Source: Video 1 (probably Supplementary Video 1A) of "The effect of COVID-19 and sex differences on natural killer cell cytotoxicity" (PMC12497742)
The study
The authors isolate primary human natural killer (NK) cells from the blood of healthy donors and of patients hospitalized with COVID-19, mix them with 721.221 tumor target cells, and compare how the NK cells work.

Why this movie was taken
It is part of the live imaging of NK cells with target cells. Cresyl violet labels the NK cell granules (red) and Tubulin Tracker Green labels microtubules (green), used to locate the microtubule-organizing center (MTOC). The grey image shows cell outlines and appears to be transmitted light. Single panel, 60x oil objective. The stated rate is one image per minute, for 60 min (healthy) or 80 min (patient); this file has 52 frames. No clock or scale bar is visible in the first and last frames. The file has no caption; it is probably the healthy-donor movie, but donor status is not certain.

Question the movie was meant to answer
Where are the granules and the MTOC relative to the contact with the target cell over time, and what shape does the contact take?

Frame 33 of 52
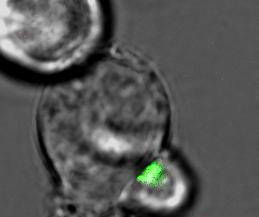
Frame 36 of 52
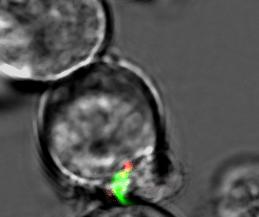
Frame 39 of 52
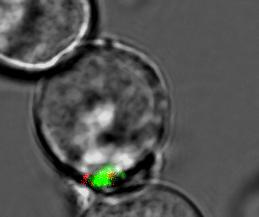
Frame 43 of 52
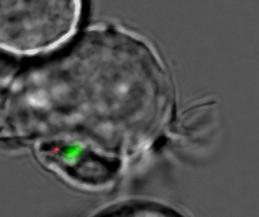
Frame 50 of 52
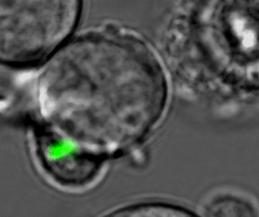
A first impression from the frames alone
Target protrusions recur where the NK cell had earlier docked its granules. In frames 34-35 the NK cell presses into the target's lower flank with Cresyl violet flush against the contact. The NK cell then moves on around the target. At frame 41 a smooth finger rises from about the same angle on the target (roughly 40 degrees below its equator, by eye). It becomes a thin veil by frame 43, leaves a small knob in frames 46-50, and a spike arises nearby at frame 52. Perforin pores are known to trigger calcium entry and membrane remodelling, so this could be a delayed local response of attacked membrane. It could also be membrane left behind by a departing adhesion. A counterpoint is that the target already had folds near this corner in frames 18-19, before stable contact, so it may simply be a habitually protrusive site.

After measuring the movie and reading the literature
Target cell ruffles near NK cell; cause unproven
In one cell pair, a tumour cell puts out fingers and veils close to where a killer cell had pressed on it; it had done so there before the attack too, but less often, and nothing in the movie tests whether the attack is the cause.

What cannot be tested comes first: these movies carry no surface mark, calcium signal, dye uptake or perforin control, and docking-site recurrence can be examined in only one cell pair. Cause is therefore untested.

The question is whether a tumour target reacts where an NK cell had pressed its granules against it. The overlap in position is seen. The NK footprint in frames 34-35 covers about 25-65 degrees below the right-hand equator; the finger of frames 41-42 is rooted at about 33-38 degrees and becomes a fan in frame 43. A knob on top of the target suggests little in-plane rotation, if it is one structure.

To see how special this is, I scored shuffled crops of that flank before decoding them. Clear protrusions stand in 7 of 29 frames before docking (17-21 and 28-29) and in 8 of 12 frames afterwards, or 8 of 29 and 11 of 12 with weak knobs. This cuts both ways. Docking is not needed for protrusion there, but activity rose afterwards, against my earlier view of a merely habitual site. Two failed automated scores lean the same way. Because protrusions come in episodes, circular shifts reach the same difference in 21% or 12% of cases, so the rise is not established.

Other evidence weakens an attack response. Protrusions stand elsewhere too: lower left in frames 1, 11 and 29, the left side in 41-42, and the equator in 52. The NK body covers the site until about frame 38; the structures then shift with the NK edge and sometimes appear joined to it, so either cell may own them. In the patient movie, where granules reportedly fail to polarize, protrusions appear in frames 1-11, some on far membrane. Yet that target is smooth in frames 17-84 under lasting contact, which counts against constant ruffling.

The paper plots granule and MTOC distances and does not discuss target protrusions, although Figure 4A shows spikes on this target in its first still. The nearest opened paper reports constitutive ruffles in mouse B-lymphoma cells (PMC11502673). What remains new is only a description in one target.

I commit to episodic ordinary ruffling (about 60%), then contact-edge membrane from either cell (about 25%), a perforin or calcium response (about 8%), and debris or focus (about 7%). The pixels support the protrusions; they do not support a claim that attack caused them.

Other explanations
(1) Contact-border or trailing-edge membrane from either cell, about 25%. For: the NK edge leaves the site in about f39-40, just before the f41 finger; ridge to the NK edge in f41-42 and curl in f45; angle shifts with the NK; early Video2 structures lie beside the contact. Against: far-side structures in both movies; f41 finger and f43 fan point outward from free target edge; f18-21 folds stand with the NK separate or nearly so. (2) Delayed local reaction to perforin or calcium, about 8%. For: overlap with the docking arc, the rise from 7/29 to 8/12 frames, and a quiet target in the movie with reported failed polarization. Against: earlier activity at the site, activity elsewhere, thin veils rather than round blebs, intact-looking target to f52, shift test not significant; no readout of attack exists. (3) Debris, another cell or focus, about 7%. For: f44 and f47 blurred, another cell enters, grainy mass in f52. Against: f41-42 fingers are sharp and joined to the border.

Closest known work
Nearest, opened: PMC11502673, mouse B-lymphoma cells constitutively form protrusions and ruffles, live-imaged every 1 min and by DIC. Same: kind of structure in a B-lineage cell. Differs: species and line, no NK cell. Left as new: only a description, in one human 721.221 target, of more protrusion on one flank after an NK contact moved along it. PMC3480409 (opened): NK-721 membrane tethers; those bridge two cells. PMC8008054 (opened): NK contact and detachment from 721.221; passages read describe no target protrusions at old contacts. PMC9813862 (opened): perforin timing, no protrusion result in passages read. PMC11850619 (opened) and PMC8181408 (opened): no match for the terms searched. PMC11458426 and PMC12358872 (abstracts only): cancer-cell actin polarises at the live NK synapse.

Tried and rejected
Two automated scores failed their controls, but both lean against my reading and are reported. Top-hat map: flags halos (f2, f25) and misses much of f20 and f41; frames over 60 px in the 20-80 deg sector 10/27 before contact and 8/12 in f41-52, mean 97.5 to 210.7 px, while 80-180 deg fell from 90.1 to 33.9 and -80 to 0 deg from 82.5 to 23.0. Fitted-edge score: the fit falls inside the cell, so the quiet upper-right flank scores about 40-60% in most frames; dock sector mostly below 30% in f1-27 but mostly above 45% in f40-52. Replaced by the shuffled-crop count. Successive-frame mean grey differences are 18-32, so no exact repeats.

